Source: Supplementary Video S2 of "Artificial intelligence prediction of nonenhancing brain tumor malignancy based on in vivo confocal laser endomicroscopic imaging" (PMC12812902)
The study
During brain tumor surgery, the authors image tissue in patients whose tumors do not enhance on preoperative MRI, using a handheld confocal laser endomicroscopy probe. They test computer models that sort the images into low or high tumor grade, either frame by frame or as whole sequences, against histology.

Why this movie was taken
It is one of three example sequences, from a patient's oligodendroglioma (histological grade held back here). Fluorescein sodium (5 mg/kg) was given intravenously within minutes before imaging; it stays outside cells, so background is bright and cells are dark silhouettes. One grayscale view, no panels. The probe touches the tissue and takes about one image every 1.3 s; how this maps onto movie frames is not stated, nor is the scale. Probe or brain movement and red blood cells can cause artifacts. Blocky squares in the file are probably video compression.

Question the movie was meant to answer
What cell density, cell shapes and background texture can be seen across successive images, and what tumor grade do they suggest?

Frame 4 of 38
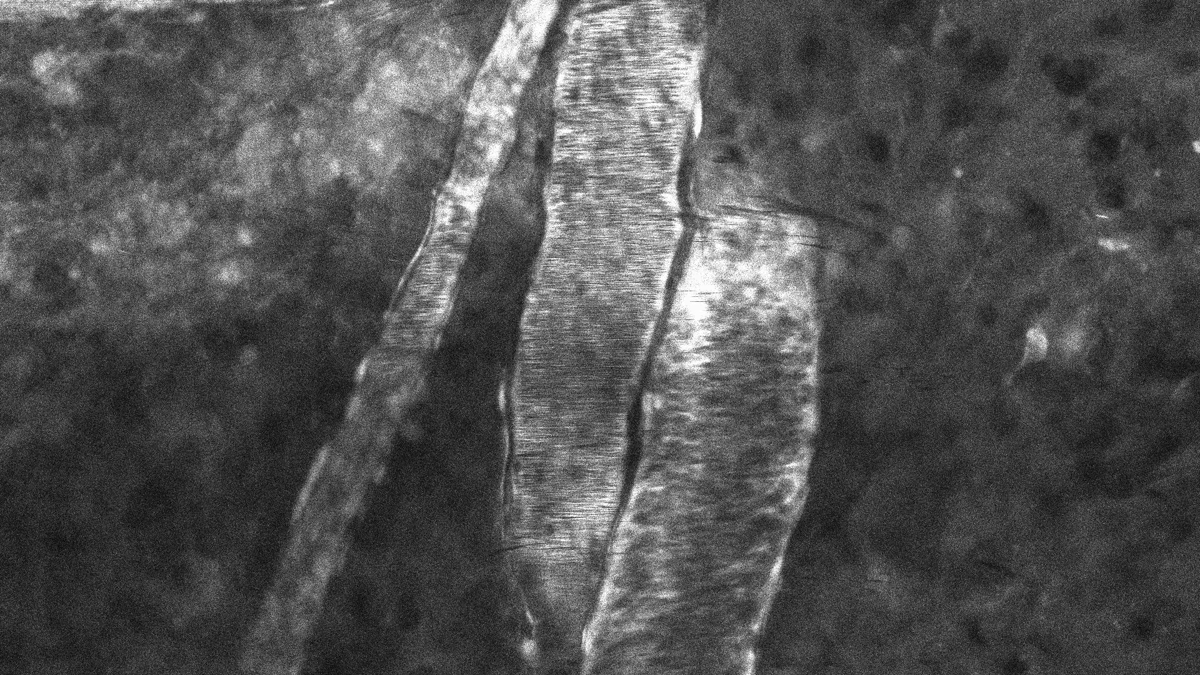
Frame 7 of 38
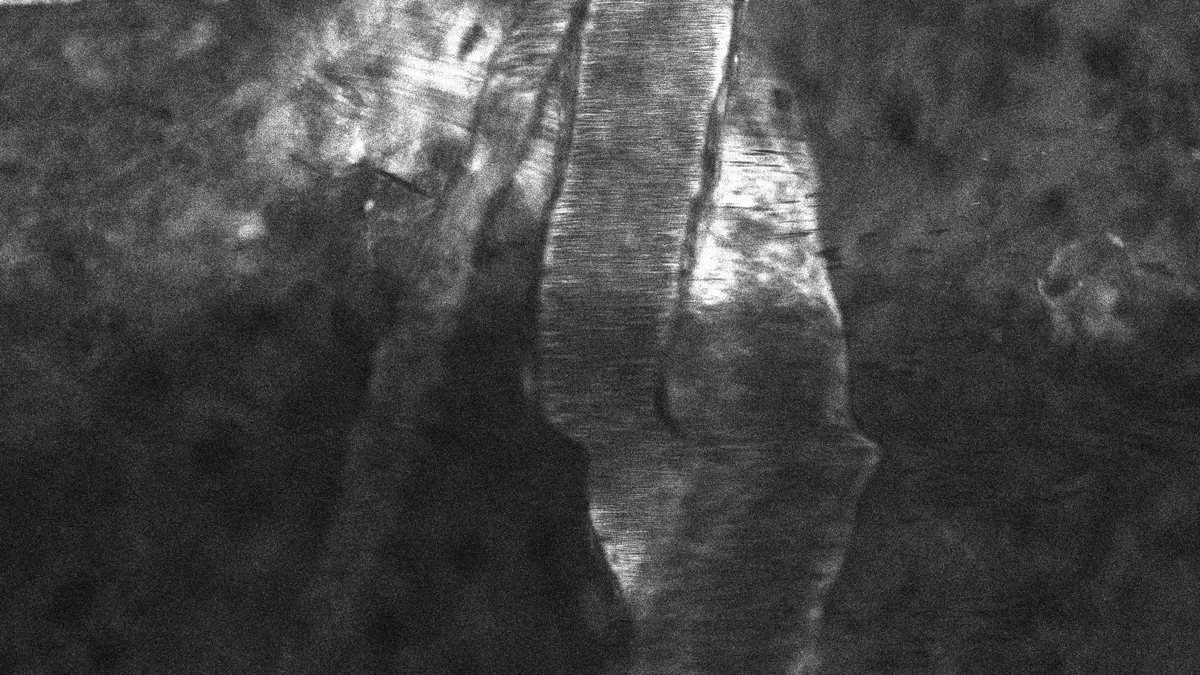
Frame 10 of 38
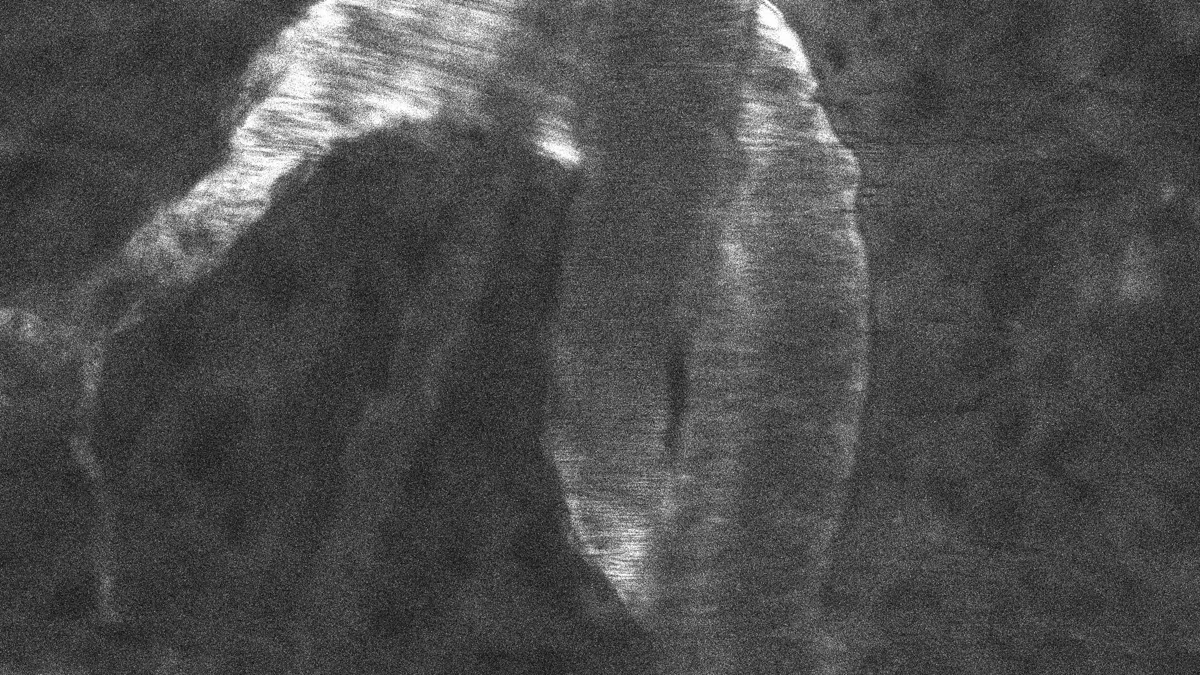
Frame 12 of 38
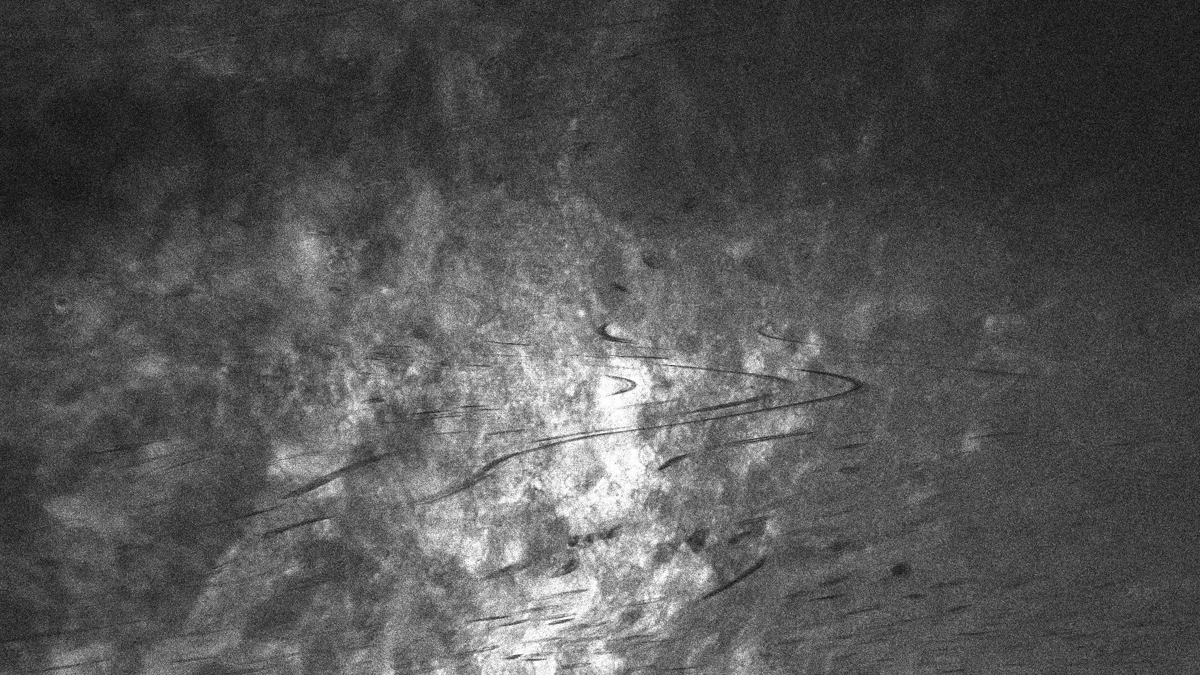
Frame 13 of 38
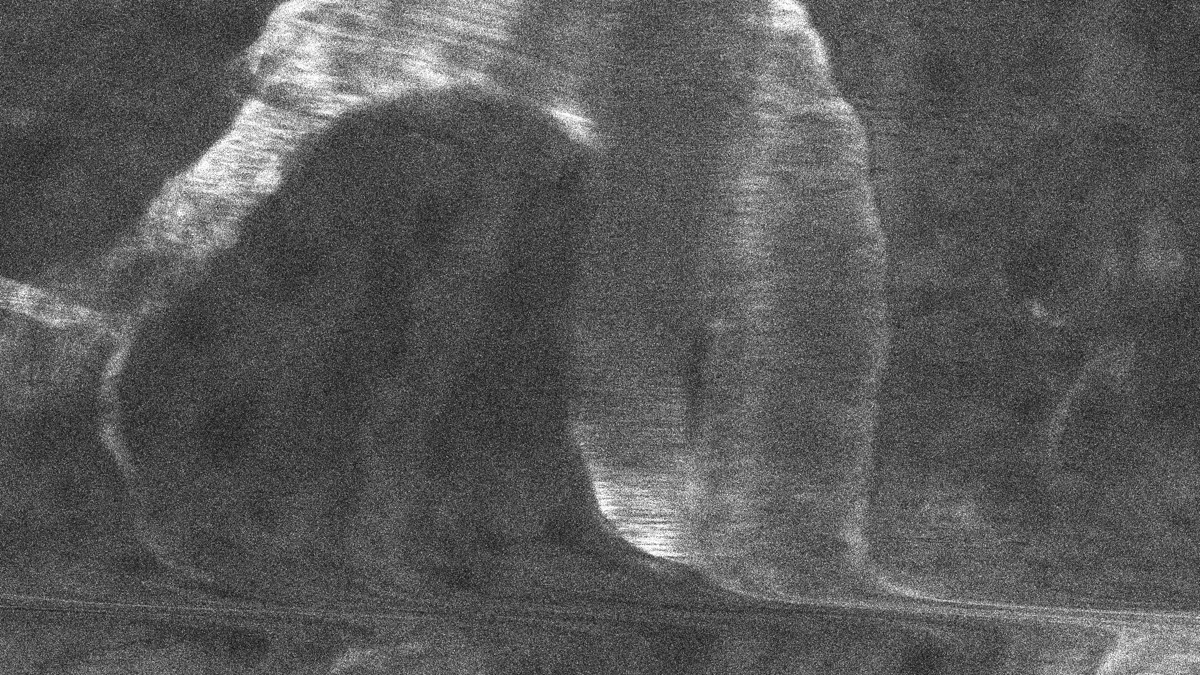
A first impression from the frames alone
Scan kinks may recur at a heartbeat-like interval, so the sequence may carry a pulse signal. Seen: in frames 3, 5, 7 and 9 the vessels jog sideways about two thirds of the way down the scan, drifting slightly upward. In frames 4, 6, 8 and 10 a weaker jog lies about a quarter to a third down. Jogs near 0.85 of the way down occur in frames 13 and 15. Inference from positions read by eye: one event about every 0.66 image fits these if every third event falls near the scan turnaround in frames 4-10 and if frame 12 is removed from the sequence. At 1.3 s per image, assuming one movie frame per image and continuous scanning, that is about 0.85 s or roughly 70 per minute, a plausible heart rate and too fast for ventilation. The notes treated these as isolated movement. If real, the phase of the pulse can be recovered from the distortion, and it independently supports the proposed reordering.

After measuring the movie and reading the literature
Vessel kinks keep time like a heartbeat
In one movie, sideways kinks in the brain vessels come from the whole view shifting in a steady rhythm of about 70 beats per minute (if each image took 1.3 s), probably the pulse though no heart recording was available to test it, and this movie's images appear to be saved out of order.

No ECG or pressure record comes with this movie, so the cause could not be tested directly; nor did the rhythm clearly repeat in the other two movies. What follows concerns one patient.

A confocal endomicroscope builds each image line by line over about a second. If tissue shifts under the probe meanwhile, straight vessels acquire kinks. The first reader suggested that these kinks recur like a heartbeat. Measuring the shift row by row between neighbouring frames confirms a rhythm.

Each pair shows alternating plateaus about a third of a frame long, while frames two apart are almost equally distorted. A single sinusoid with period 0.656 +/- 0.001 frame explains about 85% of the variance in frames 2-11, more than 100 of 100 shuffled orders. Longer periods fit as well only when given harmonics that include this rhythm. Left, centre and right of the field move together in 4 of 4 pairs checked, so this is bulk brain-against-probe motion, not one vessel pulsating.

The rhythm predicts later frames. Carried forward to frames 14-22 with frame 12 left out, phase agrees within 0.09 cycle in 8 of 8 pairs; counting frame 12 puts all 8 about half a cycle out. This is essentially an odd/even test: a gap of three images fits as well as one. Image matching supplies the rest. Five of six joins proposed by sorting file names as text match well, and five of six existing seams match poorly; the exception, 1 to 2, matches at 0.32. Frames 1, 12 and 23 look alike. The movie therefore appears text-sorted. The other two movies gave no support for text-sorting, and nothing shows that the paper's models received mis-sorted images.

Calling the rhythm a heartbeat is inference. The instrument's usual mode takes about 1.26-1.3 s per frame, giving 70-73 per minute, and arterial movement of cortex is a recognised source of distortion. The surgeon's pulse is possible. A free-running scanner wobble is not excluded: Video 1, from another patient, has an ambiguous peak at the same frame fraction. Against a wobble, the motion axis turned as the probe moved, which is modest evidence. The largest jumps probably include probe slips. Video 3 could not be tested.

In the passages read, the source paper treats motion as a nuisance, and the one figure of this case shows a still image and activation maps. The nearest opened paper, PMC6043805, already names arterial motion as an artefact source. What remains new is a measured period and phase in one sequence, and their use as a check on image order: a new case of a known kind.

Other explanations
1. Isolated hand or probe slips. Explains the largest excursions (13, 15, 25-26) but not the common period or held-out phase. About 0.03 as the whole explanation; probably superimposed.

2. Scanner wobble or frame-locked defect. Frame-locked is excluded by alternation and slow phase drift. A free-running 0.66-frame wobble is not excluded: Video 1's ambiguous best peak is also 0.66. Against it: the motion axis turned by roughly 15 degrees as the probe moved, modest evidence. About 0.08.

3. Ventilation. A 1.97-frame period (about 2.56 s, 23 per minute) fits as well or slightly better with three or four harmonics (0.90-0.91 against 0.89) but only 0.66 with one; it needs a dominant third harmonic and is fast for adult ventilation. About 0.04.

4. Surgeon's pulse through the hand-held probe. Cannot be separated. About 0.07.

5. Faster scan mode. PMC6616132 lists a 540-line option; this would raise the absolute rate, not change the rhythm. Less likely, since most images use 1,080 lines.

6. Compression. Unlikely as cause: shifts are non-zero, pair-specific and shared across the field; frames 27-38 were not used for the rhythm. Video 1 images 6-8 do show copied, zero-shift content, so this failure would have been recognisable.

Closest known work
Nearest opened: PMC6043805 (keyword passages). Same: names movement of the cortex with arterial pressure and respiration as a cause of nondiagnostic endomicroscopy images. Different: no period, rate or phase in the passages read. Left as new: a measured period and held phase in one sequence, and using that phase as one check of image order.

PMC6616132 (opened at keyword passages): scan speeds of the instrument; no keyword match for pulsation, heart or motion.

PMC13289718 (opened by keyword, a check, no match for heart or pulsation; abstract): corrects row-wise motion distortion in scanned images; same principle, not a pulse reading.

PMC12116572 and PMC9574261 (opened, no keyword match), PMC9451600 (opened, a check: hand-held instability), PMC11854171 (opened, a check: nothing on pulsation).

PMC12950750 (not opened; abstract): heart and breathing rates from vessel pulsation in real-time MRI; same idea, different method.

PMC12671177 and PMC5378343 (not opened; abstracts): rolling-shutter correction in endomicroscopy; dewarping in scanning ophthalmoscopy.

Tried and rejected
Longer periods (1.31, 1.97 frames) as fundamentals: they fit as well only with harmonics that include 0.656. Waveform shape: even harmonics nearly cancel between neighbours (inference). Period from single pairs: not determined. Gap 11-to-13 left free: one image R2 0.81, two images 0.13, but 0.4, 1.7 and 3.0 score slightly higher (up to 0.83), so phase alone does not fix the gap. File order still reaches R2 0.71 (0.58 with all pairs) against 0.83 (0.78) for corrected order. Text-sorting in the other movies: not supported; mean neighbour match is slightly lower than in file order (Video 1: 0.232 against 0.242; Video 3: 0.147 against 0.160; new joins 0.06-0.11), though these movies register poorly. The Video 1 period test assumed text-sorted numbering. Repeat in Video 1: ambiguous. Checks failed or returned nothing and a check returned only a plot; none is used for numbers.

